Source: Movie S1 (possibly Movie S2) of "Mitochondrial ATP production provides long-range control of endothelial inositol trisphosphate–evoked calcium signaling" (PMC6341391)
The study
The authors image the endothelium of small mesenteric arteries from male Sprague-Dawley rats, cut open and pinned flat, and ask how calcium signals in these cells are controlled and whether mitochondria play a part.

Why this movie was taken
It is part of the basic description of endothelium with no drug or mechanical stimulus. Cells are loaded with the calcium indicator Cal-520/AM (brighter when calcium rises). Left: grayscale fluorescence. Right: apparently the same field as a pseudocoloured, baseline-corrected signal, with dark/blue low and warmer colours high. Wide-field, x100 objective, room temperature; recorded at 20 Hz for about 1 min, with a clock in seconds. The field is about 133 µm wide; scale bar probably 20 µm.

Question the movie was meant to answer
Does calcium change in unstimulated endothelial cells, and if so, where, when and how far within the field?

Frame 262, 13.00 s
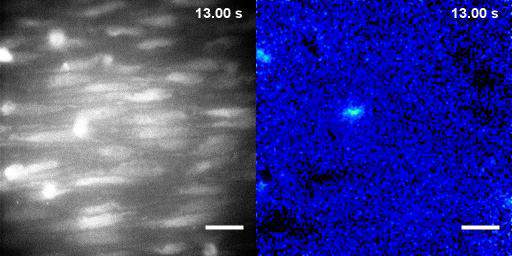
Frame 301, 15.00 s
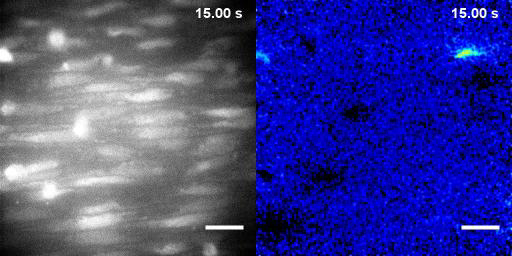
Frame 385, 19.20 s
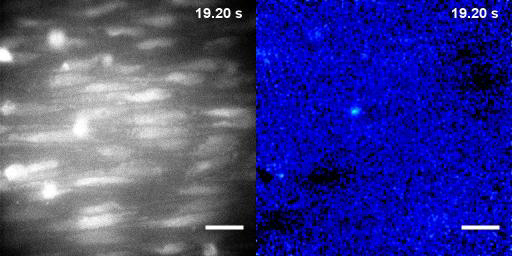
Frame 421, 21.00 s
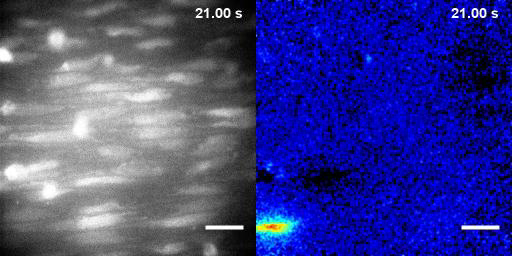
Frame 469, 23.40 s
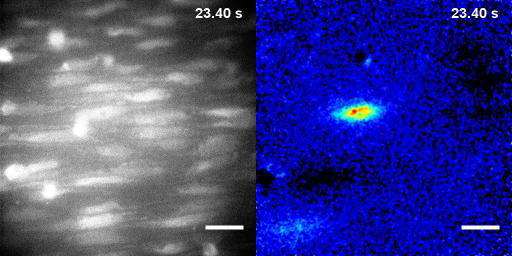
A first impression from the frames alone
Brief firings come at shortening intervals and then give way to one long pulsing event from the same focus. Frames and notes: starts near 12.4, 16.4, 19.1 and 21.4 s, so intervals shorten from about 4 to 2.7 to 2.3 s. Each begins before the raw signal has fully cleared. The fourth recruits much more release and lasts over 12 s, although the starting point agrees within about 1 µm. One site can therefore work in two modes. Established: IP3 receptors are co-activated by IP3 and calcium, so residual calcium or rising IP3 could push the site past a threshold. The step to a long event suggests a switch rather than graded growth. The switch was seen once.

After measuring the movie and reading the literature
One calcium site's long event is overlapping pulses
One spot in a resting artery-lining cell released calcium in three separate pulses and then in seven closely spaced ones whose signals overlapped into what looks like a single 12-15 second event; this was seen once, and no trigger or switch is shown.

Tests that are missing or came out against the finding come first. A switch between two modes would need many bursts at one site; there is one, at one of six active foci, and neither other movie is independent. The timing itself is not clearly special: seven of thirteen events in 10 s has P = 0.063 if firing is random, a run of three shortening intervals turns up in 84% of shuffles, and the full run of five in 5.6%. Residual calcium does not predict long events: four of four events that began on more than 10 grey levels at the bottom-left foci were brief, and the train here stops when residual calcium is near its highest.

What is seen is sound. The central site fires at 12.2, 16.2, 18.8 and 21.1 s, the last three before the signal has cleared, then stays raised until about 36 s. All pulses arise within about 2 µm. Drift, clipping and repeated frames do not explain it.

The long event resolves at the focus into seven pulses 1.1 to 2.5 s apart. Its first rise is no steeper than in isolated events, though its deconvolved size is larger (53 against 42 at most); the next six fall within the isolated range. One of those six is missing from a whole-cell average. Simple addition of isolated events is not enough (R2 0.28-0.62): the signal falls more slowly after the long event. If the decay is set to the 2.8 s measured there, pulses alone fit well (R2 0.97), in a flexible model. Part of the slower fall at the focus reflects wider spread. Slower clearance and continued low-level release cannot be told apart. So the long event is best described as overlapping pulses plus a slow component of unknown cause; feedback by calcium or IP3 is inference.

The authors plot this sequence as the starred trace and kymograph of Figure 1, mark the pulses as separate events, and state that single sites fire repeatedly with varied size. Caged IP3 and acetylcholine evoke repeated peaks in Figures 4 and 5. The proposed mechanism is already modelled for receptor clusters (PMC4288706), and accelerating puffs are described in HEK cells (PMC7253181). I conclude that the observation is real, already displayed and largely ordinary; a burst state is possible but unproven, and a residual-calcium switch is not supported.

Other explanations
(a) Residual calcium tips the site into a distinct long mode: about 8%. For: the largest isolated-phase residual (11) precedes the long event. Against: 4 of 4 events starting on a residual above 10 grey at the two bottom-left foci, where the signal was seen to rise from rest, stayed brief (half-durations 0.4-1.3 s; these two foci may share light, so perhaps three independent events), as did one at upper right that began on 18.8 at movie start (2.3 s). The train ends at 31.7 s with residual near its highest. Needed test: duration against residual and interval over many bursts; cannot be run with one.
(b) Sustained low-level release beneath the pulses, as in puff-to-wave models: about 12%, and compatible with the pulse train. For: slow excess, wider spread. Against: slower decay alone gives R2 0.97-0.98. Not separable here.
(c) Chance clustering of independent firings, with no burst state: not excluded, about 30% as an account of the timing (it overlaps with the best explanation, which is about shape). 7 of 13 events within 10 s has P = 0.063 under random timing; interval CV is 0.86; a run of three or more shortening intervals occurs in 84% of shuffles and the observed run of five in 5.6%.
(d) Drift, focus, clipping or scaling: under 3%.

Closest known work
PMC6341391 (source, opened): same cell, trace and kymograph; it does not discuss intervals or a switch. PMC4288706 (opened, passages) is nearest for mechanism: IP3-receptor cluster model with Xenopus oocyte data, several-second releases interspersed with puffs, reopening by residual calcium, rising puff frequency between waves; differs in cell type and minute timescale. PMC7253181 (opened, passages): HEK cells, evoked cell-wide signals with an accelerating flurry of puffs and a second diffuse mode; there puffs stop before the peak, here pulses continue through the plateau. PMC3364945: abstract only. What is left as new: only the description of interval order in one already plotted trace, which is not statistically secure.

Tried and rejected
Came out against a switch or a burst state: random-timing test P = 0.063; shuffled-interval tests; brief events on high residual elsewhere. Came out against pure summation: isolated-event kernels, and the fixed-decay fit. First pulse-centroid method failed on the plateau (locked on to noise) and was replaced. The whole-cell ROI missed one of the six later pulses. Drift, repeats, clipping and the 42 s flash were excluded. Searches for endothelial bursts or accelerating puffs gave no closer endothelial paper. Could not be run: duration against preceding interval or residual over many bursts; independent movie; IP3 uncaging.

